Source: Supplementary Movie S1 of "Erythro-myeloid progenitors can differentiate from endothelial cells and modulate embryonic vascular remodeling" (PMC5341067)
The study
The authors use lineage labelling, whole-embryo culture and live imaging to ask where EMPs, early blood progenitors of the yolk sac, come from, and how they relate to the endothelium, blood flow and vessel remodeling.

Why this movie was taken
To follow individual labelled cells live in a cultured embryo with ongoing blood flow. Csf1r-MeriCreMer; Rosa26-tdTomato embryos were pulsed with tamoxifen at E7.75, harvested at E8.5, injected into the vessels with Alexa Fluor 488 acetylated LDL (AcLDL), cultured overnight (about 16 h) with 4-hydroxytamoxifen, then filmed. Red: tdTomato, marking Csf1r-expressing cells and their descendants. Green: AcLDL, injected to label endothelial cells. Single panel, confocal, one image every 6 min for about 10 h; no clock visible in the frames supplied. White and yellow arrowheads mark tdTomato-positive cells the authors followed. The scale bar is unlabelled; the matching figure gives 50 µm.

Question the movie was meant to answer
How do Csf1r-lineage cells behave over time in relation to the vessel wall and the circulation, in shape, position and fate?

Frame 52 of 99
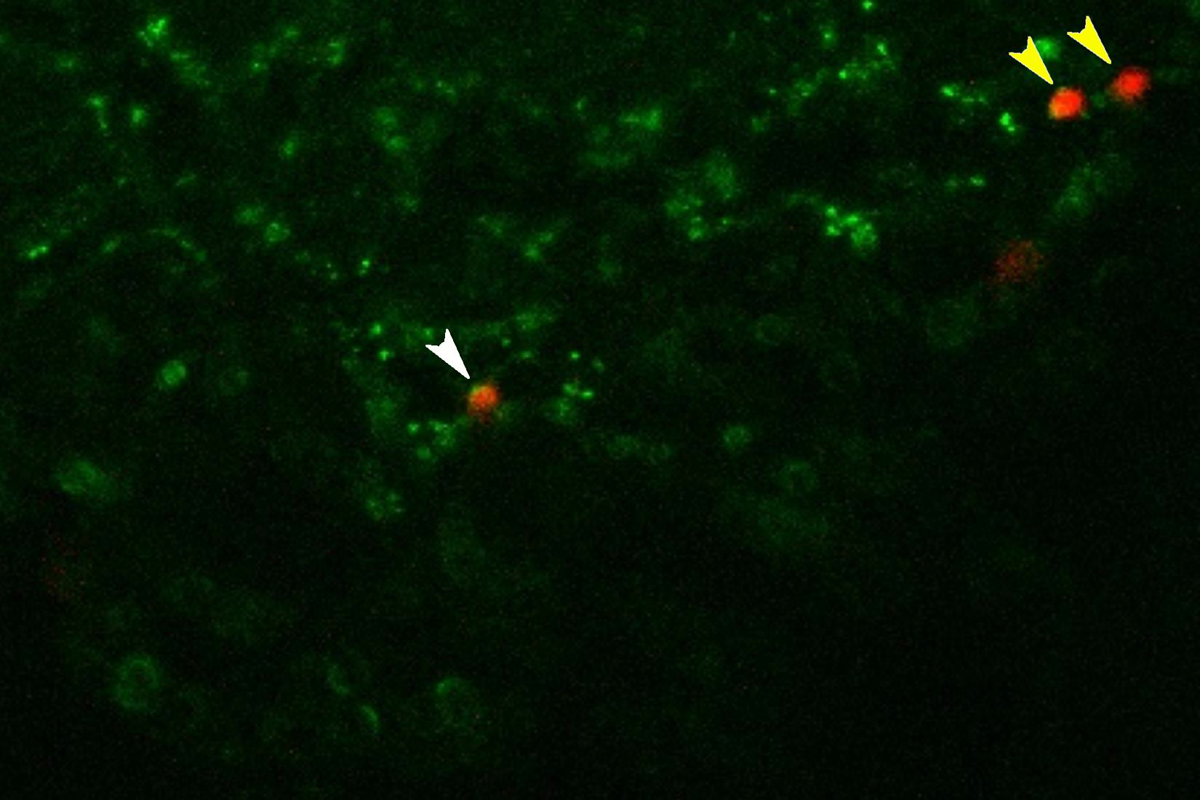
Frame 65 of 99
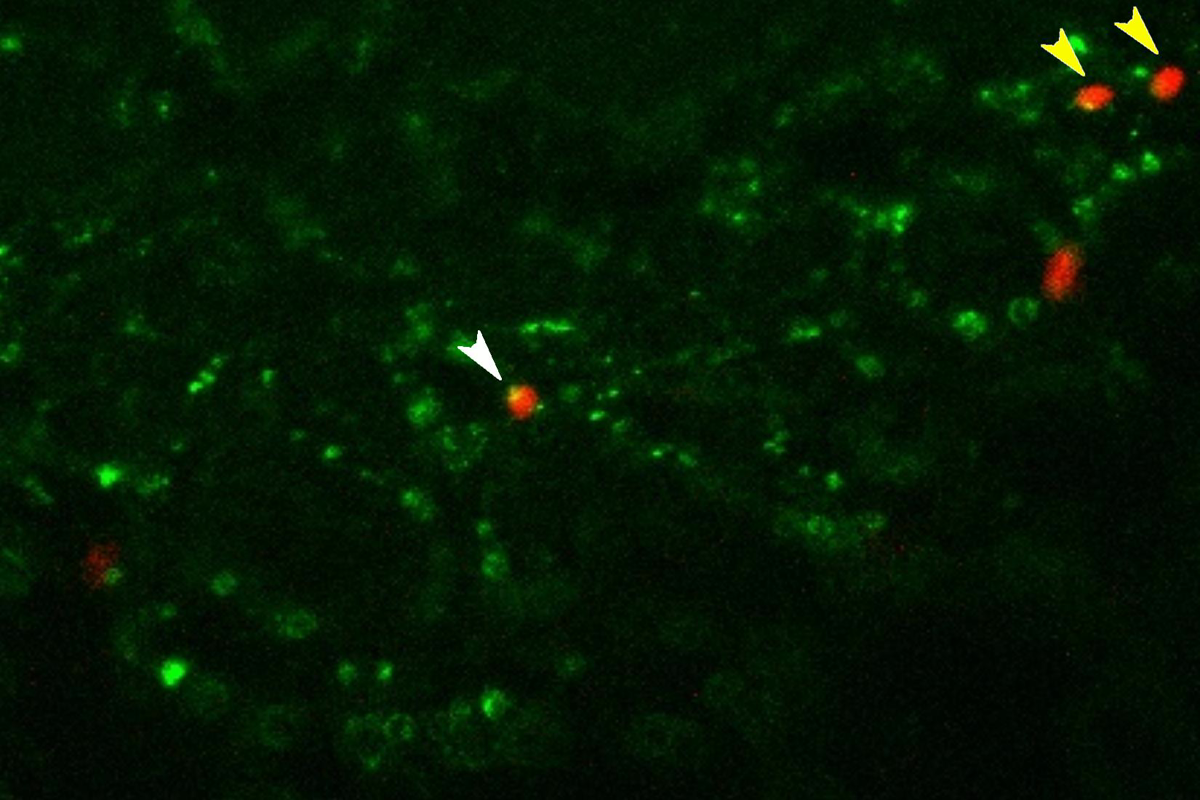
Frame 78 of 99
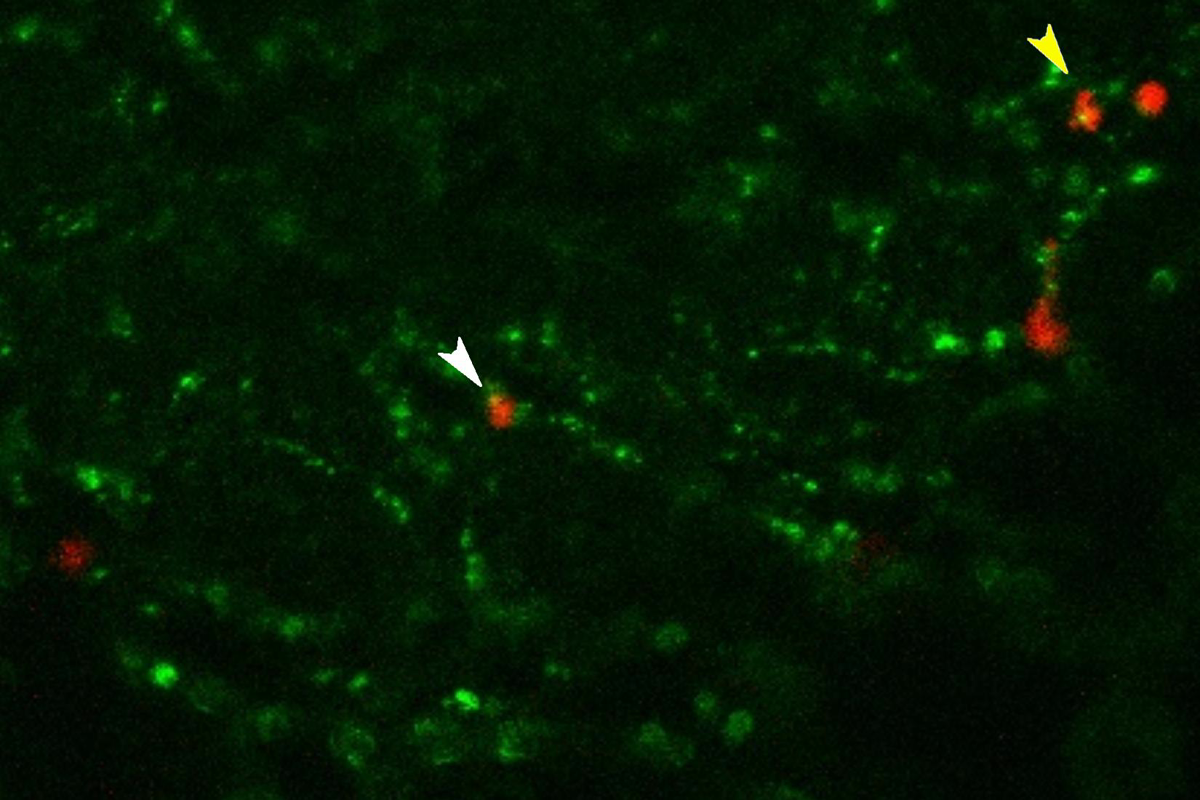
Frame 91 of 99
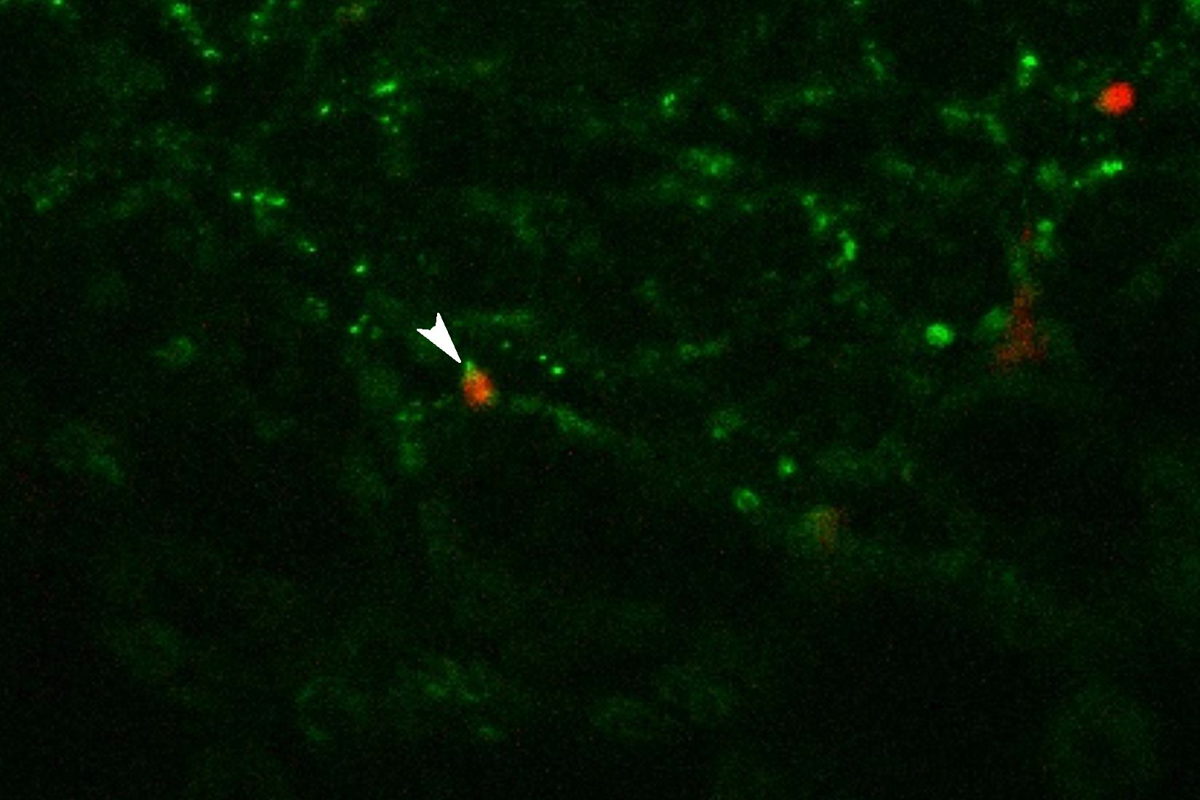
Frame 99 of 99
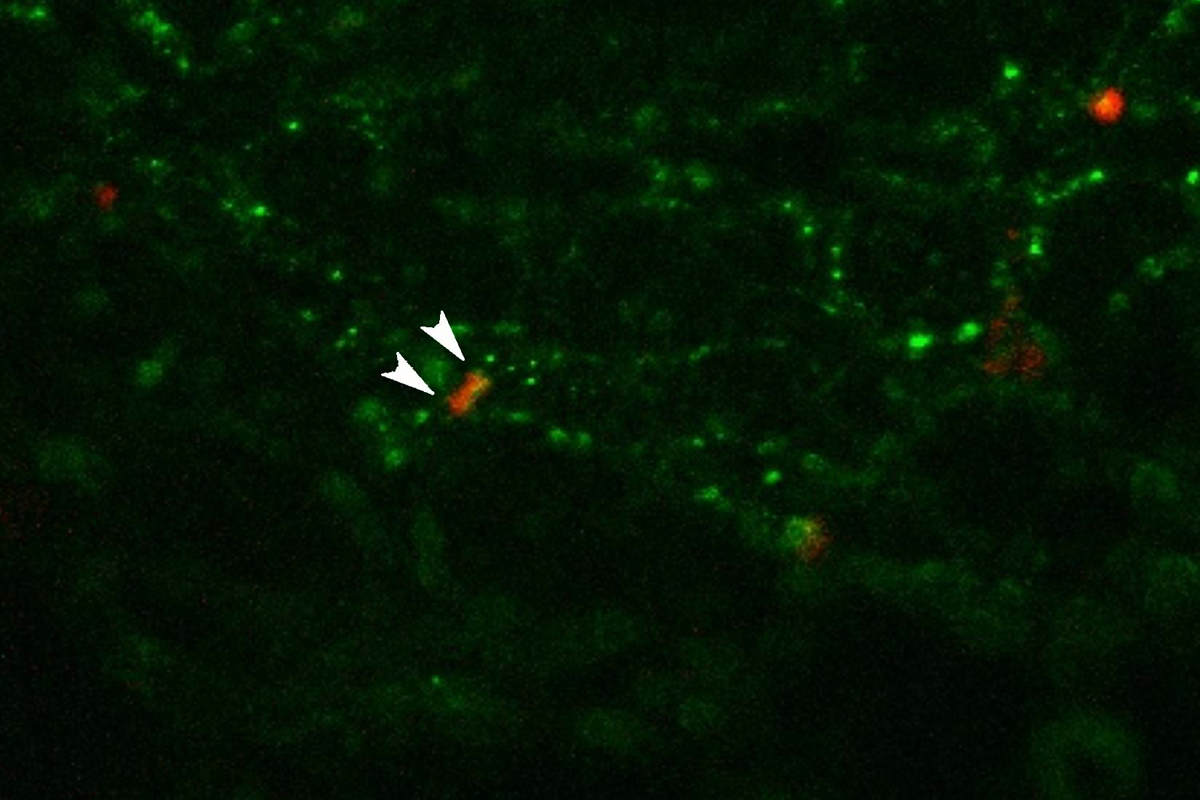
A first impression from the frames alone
A rounded Csf1r-lineage cell spreads onto the vessel wall, the reverse of the white-arrowed cell's path. The cell is a sharp, smooth oval around frames 62-71. It becomes indented by 73, draws out a thin process along the AcLDL-positive strand by 76-78, and ends at 93-99 as a dim, broad-based, patchy triangle that still extends along the strand. Over the same hours its AcLDL-positive neighbours stay recognizable, so focus alone does not explain the new shape. Round-to-spread conversion in place could be differentiation into a stellate macrophage, embedding in a post between vessels, or the cell joining the endothelium. Contribution of Csf1r-lineage EMPs to endothelium has been claimed and disputed in other work, so a live candidate would matter. Breakdown of the cell is the main dull alternative.

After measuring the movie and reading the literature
Compact early blood-lineage cell stretches into branched shape
In a living mouse yolk sac, one of about six labelled blood-lineage cells, a smooth oval for about seven hours wherever it was in focus, put out a long tail, slid about one body length and ended as a dim, three-cornered shape; whether it was a moving macrophage, a dying cell or something else could not be tested.

No z-stack, death dye or cell-type stain exists for this cell, so its identity and survival are untested. What follows is one cell of about six in one movie, with no repeat in the two others.

The movie was published to show flat Csf1r-lineage cells rounding out of the vessel wall. One unarrowed cell in the same field does something like the reverse, and the shape change is real.

For about seven hours, wherever it is in focus, this cell is a smooth oval with a few AcLDL puncta. At frame 73 a notch appears. From 75 to 78 a process grows along a row of AcLDL-positive bodies, raising total height from about 62 to 125 px. The body becomes a hook and a wedge, then from about frame 89 a dim, three-cornered patch. With neighbouring AcLDL beads equally bright, solidity falls from 0.95-0.97 to 0.60-0.78; blurred earlier frames show no tail. The match is not perfect: whole-field sharpness is lower late on, and red brightness swings between neighbouring frames. That weakens any reading of the dimming more than of the shape.

The first reader's wording needs correction. After alignment on the green channel, the body moves about 50 px, roughly 30 um, while the process tip stays near its place until about frame 89. This is displacement with a tether, not spreading in place. The 'vessel wall' is also uncertain, because much of the green row consists of ring-shaped bodies.

A motile myeloid cell or early macrophage is the favoured reading (about 45%). Breakdown is the serious rival (about 30%): red falls by more than half, the body is patchy and a dot lies apart, while two other cells lose little, and S3 contains a spread mass that fragments and fades. Against it, another cell in this movie goes from dim and patchy to compact. Joining the endothelium has no positive marker.

The source paper displays the cell in Fig. 4, compact at 7.6 hr, tailed at 8.3 hr and triangular by 9.4 hr, without mentioning it, and raises reintegration only for a different cell. Rounded and dendrite-bearing yolk sac macrophages are known in mouse, and live re-ramification in chick. What remains new is a single followed mouse cell of unknown identity. A z-stack, a death dye and F4/80 with VE-cadherin staining would decide it.

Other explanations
1. Breakdown during or after stretching, about 30%. For: red sum down 54% and still falling at the end while two other labelled cells lose little; patchy body with a hole and detached dot; S3 contains a spread mass that leaves round fragments and a fading remnant. Against: no compact bright fragments here; the process appears about an hour before the lasting dimming; a bright body is present at 87; another cell in this movie goes from dim and patchy to compact. No death marker.
2. Flattening or sinking partly out of a thin optical section: not exclusive, probably adds to the dimming, since red swings between neighbouring frames at similar bead brightness. Blur alone gives a compact outline, not a tail.
3. Joining or returning to the endothelium, about 8%. For: AcLDL puncta, path along the AcLDL row, final position between vessels. Against: no lining profile or junction marker; the green row is largely ring-shaped bodies, not proven endothelium; AcLDL also labels macrophages in the adult.
4. Passive stretching of a wall-embedded cell, about 12%. For: slight local opening, about 15 px by eye. Against: the body moves about 50 px.
5. Focus, frame or bleaching artefact alone, about 5%: unlikely for the shape; frame duplication is harmless.

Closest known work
Nearest in tissue: PMC5758709 (opened), mouse yolk sac intravital work. Same: Csf1r/Cx3cr1-lineage spherical pre-macrophages and, with maturation, F4/80+ dendrite-bearing macrophages beside vessels. Differs: the passages read infer the change from populations and stages, not one followed cell.
Nearest in behaviour: PMC4197536 (opened), chick CSF1R reporter. Same: live vessel-associated macrophages round up, divide, then both daughters resume a ramified shape and crawl; no integration into vessel walls seen. Differs: species, and already macrophages.
What is left as new: one followed mouse yolk sac cell changing from oval to branched, if it is alive; its identity is unknown.
Al-Roubaie 2012 (quail; not opened, known only through PMC4197536): phagocytic cells in vessel walls, reinterpreted there as circulating endothelial cells.
PMC8205888 (opened): only its citation of Plein 2018 was reached; Plein, whose title claims EMPs contribute endothelial cells, was not found by search or opened.
PMC5341067: the source, reporting the opposite order (elongated to round).

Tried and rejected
Focus as the whole cause of the shape: rejected by approximately matched frames and by blurred frames that keep a compact outline; not rejected as part of the dimming. Duplicate frames: one pair, 78/79, harmless. General bleaching: too small in two other tdTomato cells. Spreading in place: rejected after alignment on green. Mitosis, suggested by the notch at 73: no two daughters follow. Merger with a second tdTomato cell: none seen approaching. A first script failed and one printout stopped at frame 37; rerun from frame 39. Repeat in S2 and S3: not found. The detached dot and the final loss of red remain unexplained.

